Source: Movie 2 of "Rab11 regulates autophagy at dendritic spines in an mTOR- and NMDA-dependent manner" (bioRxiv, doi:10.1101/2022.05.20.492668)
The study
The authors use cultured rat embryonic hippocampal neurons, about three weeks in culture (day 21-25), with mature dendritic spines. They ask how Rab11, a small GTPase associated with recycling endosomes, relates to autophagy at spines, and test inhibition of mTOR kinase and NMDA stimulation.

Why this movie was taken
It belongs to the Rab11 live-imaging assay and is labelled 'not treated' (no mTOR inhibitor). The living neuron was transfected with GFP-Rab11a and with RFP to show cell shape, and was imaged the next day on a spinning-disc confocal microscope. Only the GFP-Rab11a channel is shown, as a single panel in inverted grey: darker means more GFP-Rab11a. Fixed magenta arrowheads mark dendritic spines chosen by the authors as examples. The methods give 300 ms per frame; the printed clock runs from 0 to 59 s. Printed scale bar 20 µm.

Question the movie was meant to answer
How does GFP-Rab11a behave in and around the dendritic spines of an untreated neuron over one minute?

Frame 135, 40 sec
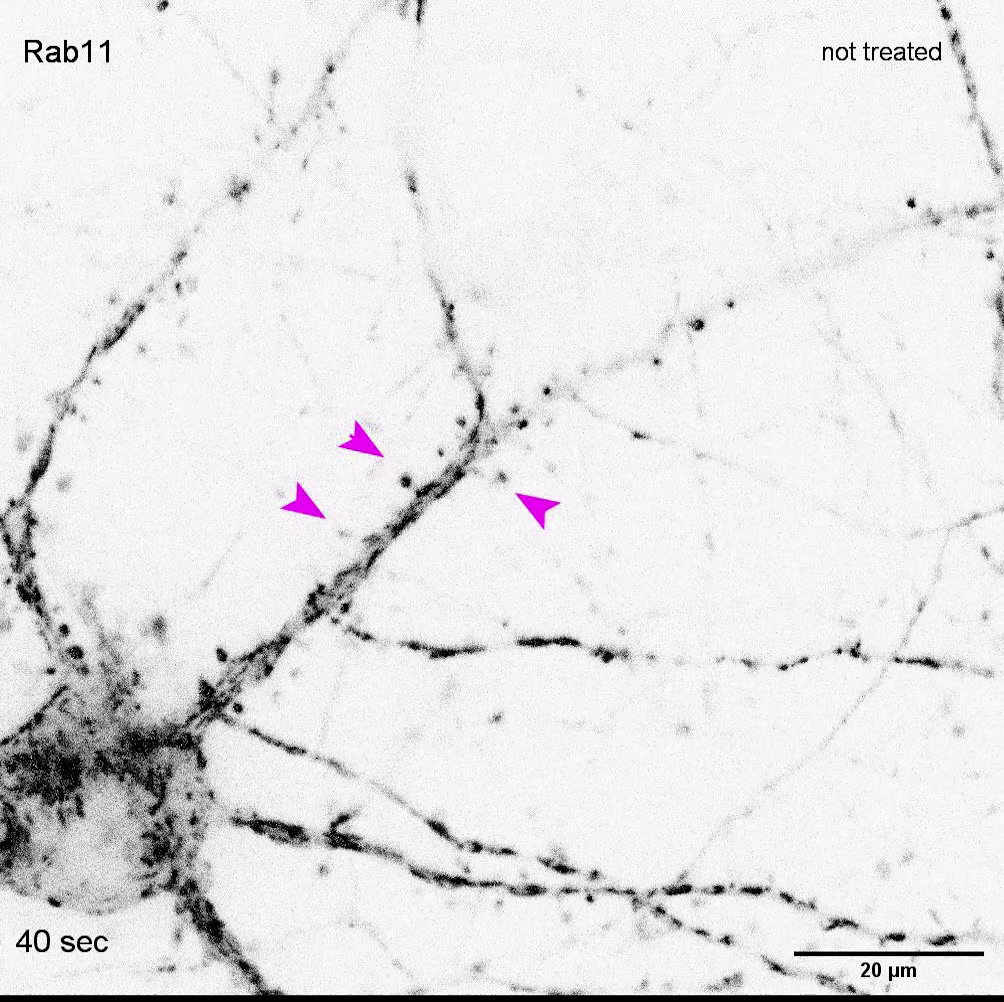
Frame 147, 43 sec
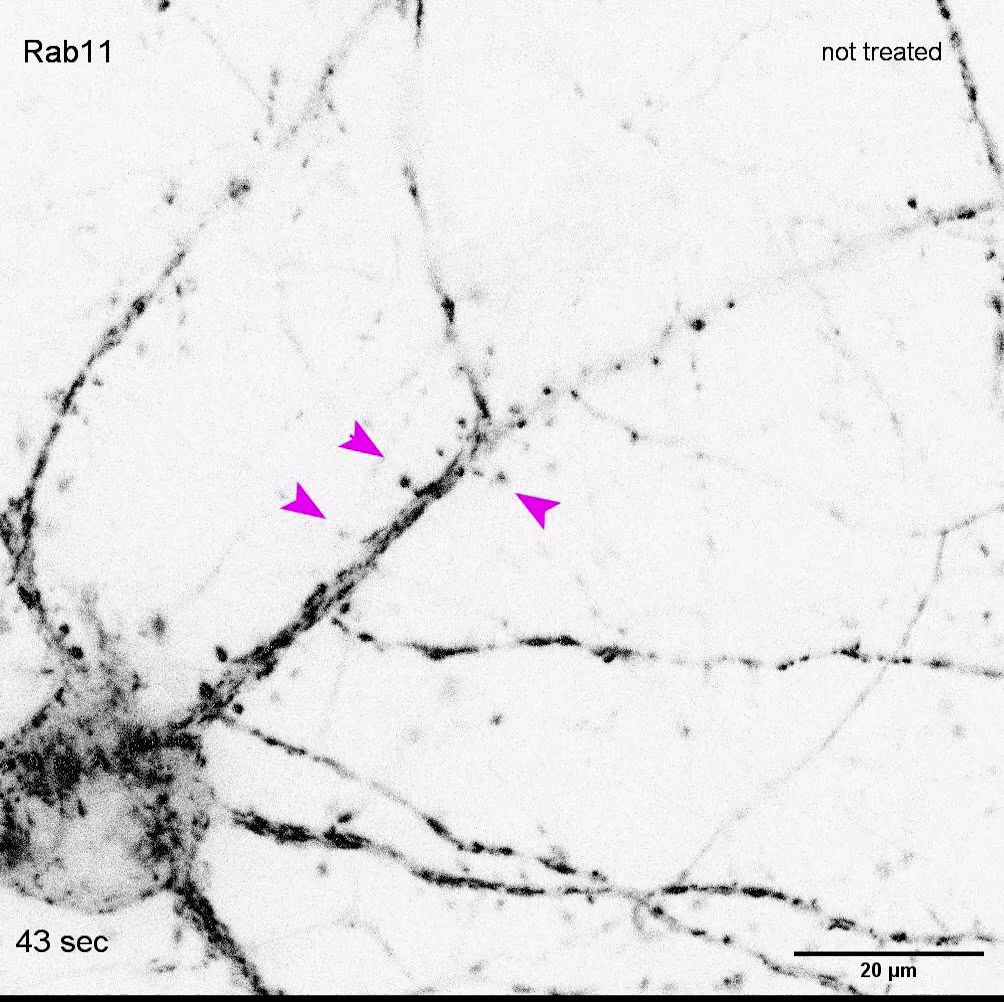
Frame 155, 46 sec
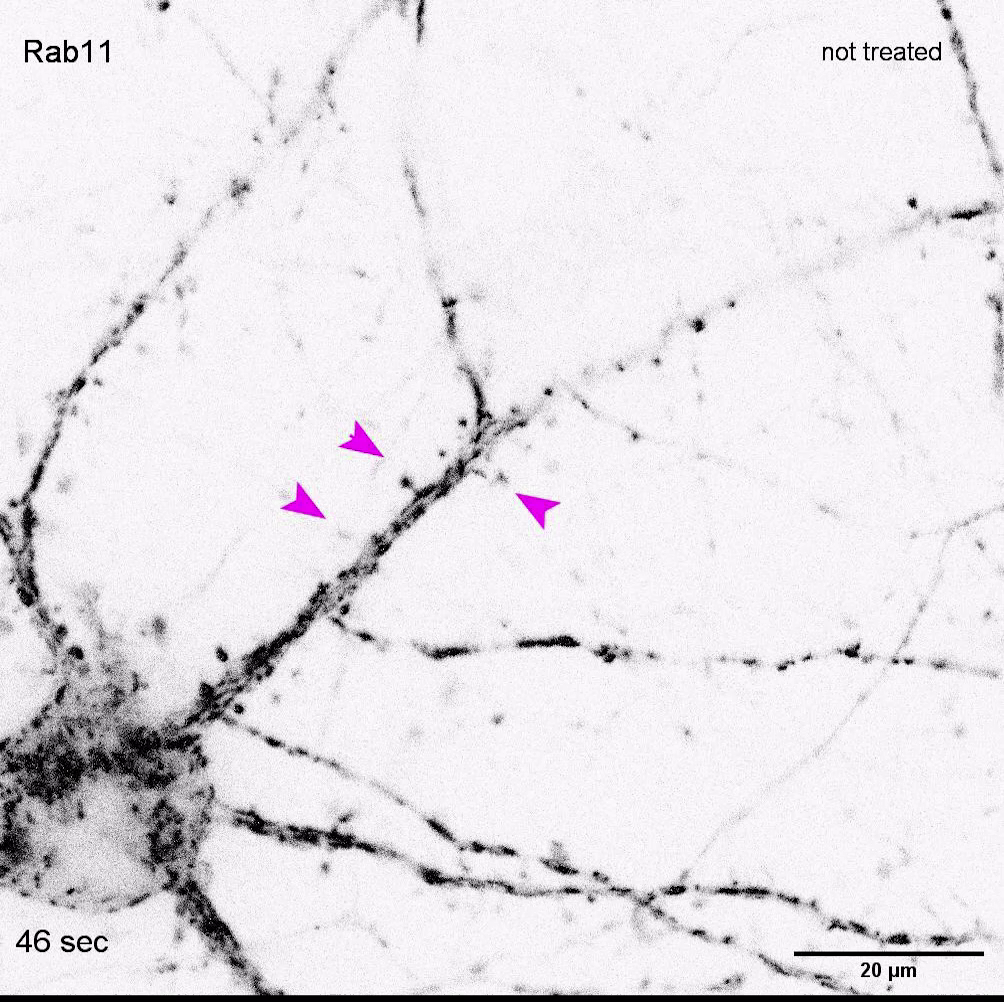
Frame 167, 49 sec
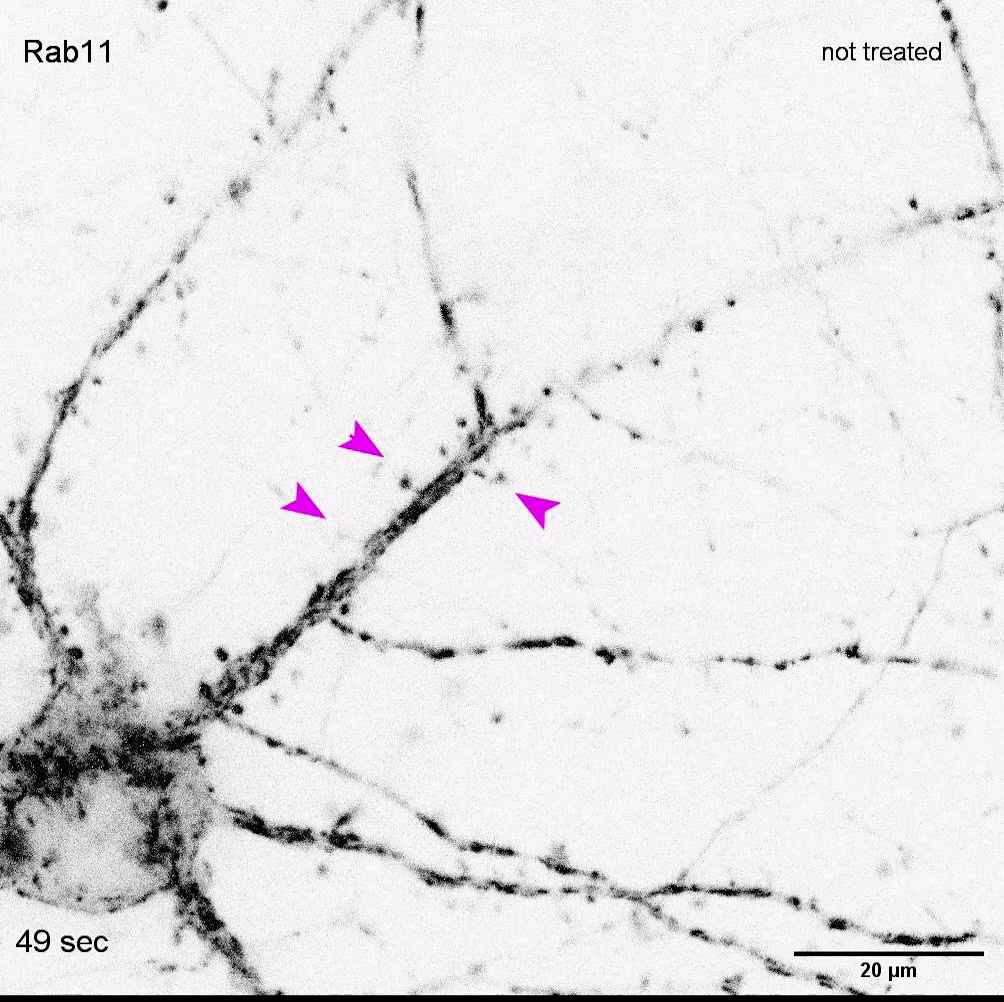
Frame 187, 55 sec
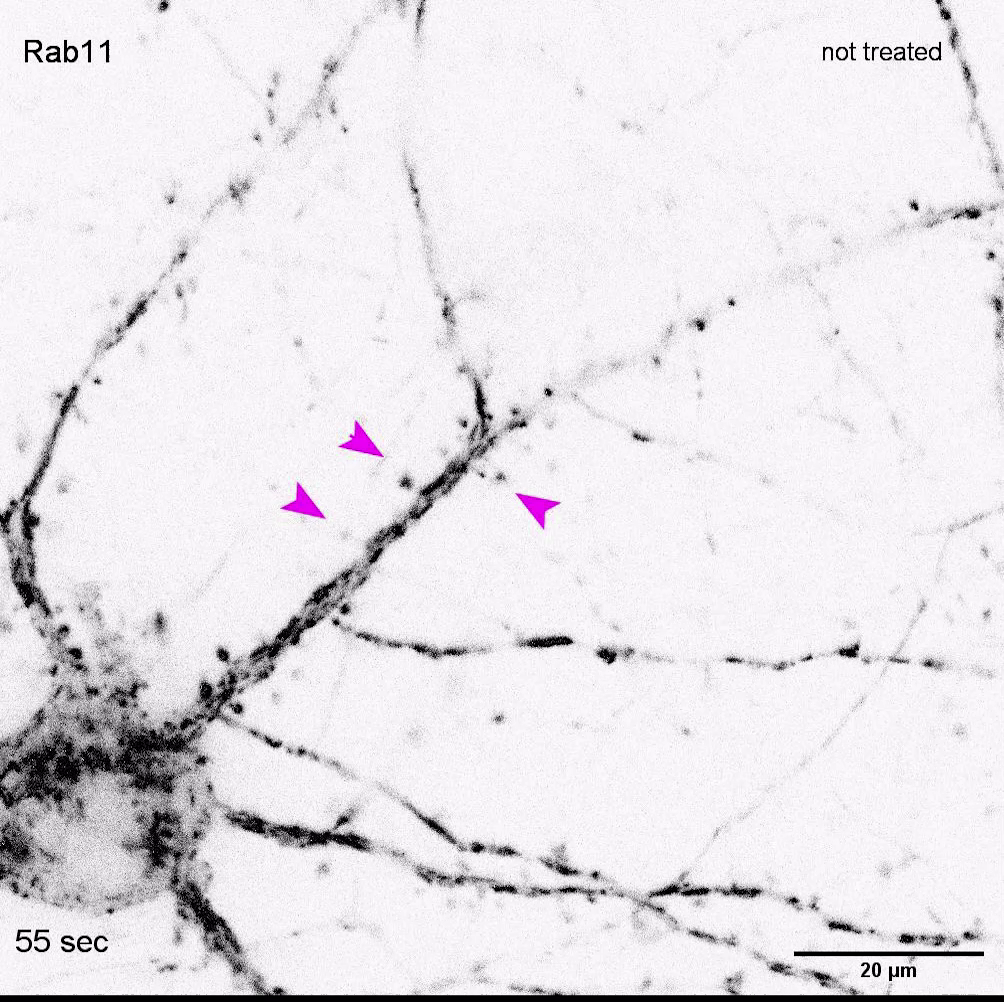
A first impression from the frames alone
A membrane streak spans the neck, breaks to leave a head spot, and the cycle repeats. Seen: a thick curved streak fills the neck at about 39-42 s and breaks by 43 s into a head spot and a knob at the shaft. The head dims at 46 s, a link crosses again at 47-49 s, and label gathers in the head by about 50 s. Near the end it thins to an arc linked to the shaft. Inference: a tubule may be stretched through the neck and divided, so that spine loading occurs by scission of a shaft-connected tubule and not by passage of a whole vesicle. Thinning below detection would look the same.

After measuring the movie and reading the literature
Rab11 streak repeatedly bridges one spine's neck
In one spine of one untreated neuron, a streak of Rab11-labelled membrane joined the head to the dendrite four times in about 20 seconds and was seen to break three times, but the movie cannot tell a cut tubule from separate carriers passing through the neck.

The claim that loading occurs by scission cannot be tested here: photobleaching, super-resolution and fission inhibitors are all missing. What can be tested is whether the streak, breaks and returns are real.

They are, in one spine of one neuron. Each picture is stored twice, so sampling is 0.6 s. The dimmest point of the neck rises from about 65 to 202-235 at 39.0-42.0 s and falls to 54-60 at 43.2-44.4 s, leaving a head spot and a shaft knob. Further links appear at 47.4-49.2, 52.8-53.4 and 58.2-59.4 s: four links, three seen to break. The null strip gives 22 +/- 8; a control line never bridges (0/100). The RFP fill in Movie 1 shows a neck that persists. Brief bridges before 30 s make this irregular, not a cycle.

The evidence on loading is mixed. The head was 166 before the first, longest link and 171 after, and most label that came with the bridge left again. But mean head signal was higher after two of three completed links (120 to 148; 148 to 170), which favours delivery. Delivery of a whole carrier would look the same. The head also filled near 33 s and dimmed at 45-47 s without a full bridge, which favours movement that does not need one. RFP in the head falls from 98 to 71 and partly recovers over the same seconds, so bleed-through, tilt or focus may exaggerate the head changes. Neck label is 0.46-0.78 um wide by the printed bar and near the display ceiling, so one tube and two touching carriers cannot be told apart; gaps above background also allow a thinned tube.

I favour ordinary shuttling of elongated or clustered carriers (about 65%); true division about 15%.

Repetition is weak. Of three spines measured in this neuron, one shows recurrent full bridges, one a flickering link that fades, one none. Movie 3 gives only faint hints by eye. In Fig. 1C another example before drug shows a streak through a neck at some times and beads at 30 s.

The source paper scores such events as mobile vesicles, in about 66% of Rab11-positive spines. In the passages searched it does not discuss continuity or division. It is the nearest known work I opened; PMC5624785 shows moving Rab11 endosomes in dendrites. Wang 2008 was unavailable. What is left as new is a fine-timed description of one spine, with mechanism open.

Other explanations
1. Continuous tubule cut in the neck, leaving a piece in the head (about 15%). For: no dip at 41.4 s, central gap opening within 1.2 s, shaft knob, head gain after 2 of 3 links. Against: no head gain after the longest, cleanest link; blur and clipping; residual signal in the gap. Continuity and scission untested.
2. Continuous tubule that only thins below detection (about 12%). For: gaps 54-60 against null 22. Against: two separate carriers predict the same residual blur.
3. Focus, tilt or shape change as the main cause (about 8%). For: RFP head falls and recovers with GFP; neck correlation 0.39-0.51, though bleed-through would do the same. Against: neck GFP changes about fourfold while neck RFP stays within 88-130; neighbouring spot steady; drift small.
4. Noise, compression or repeated frames: rejected (null strip and null line clear; lag-one correlation 0.80 across distinct pictures).
5. Overexpressed GFP-Rab11a elongating endosomes: not testable here and could accompany 1 or 2 or shuttling.

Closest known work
Nearest: the source preprint 10.1101/2022.05.20.492668 (opened, passages and figures): same assay and event type, scored as vesicle mobility; Fig. 1C shows similar streaks. Left as new: only the 0.6 s description of repeated bridging and clearing in one spine. PMC11864627 (opened, key-word passages): authors' summary, Rab11a endosomes immobilised in spines by INK128; no neck bridges in what was returned. PMC5624785 (opened, passages): moving GFP-Rab11 and TfR endosomes carrying GluA1 in dendrites; no neck tubules in those passages. PMC6218485 (opened, passages): review of recycling-endosome traffic in LTP. PMC2585749 (Wang 2008, myosin Vb and recycling endosomes): tried, not available, so the most relevant earlier imaging is unchecked. Abstracts only: PMC7546627 (ER visits to spines, blocked by dominant-negative myosin V), PMC3091875 (tubular endosome fission, dynasore), PMC4214196 and PMC8353527 (recycling-tubule scission outside spines).

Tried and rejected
Frame repeats removed before measuring. My first path for the arrowed spine missed its neck and its no-bridge result was discarded; it was redrawn. The second arrowed path may also be imperfect. Drift and loss of the neck itself do not explain the bridges. Conservation of label across the breaks was tried as a scission test and is inconclusive: first link no head gain, second and third with gain, all limited by clipping and out-of-focus label. Ten literature searches (16-18, 22, 23, 25-27, 37, 38) found no report of this exact sequence; coverage is incomplete.

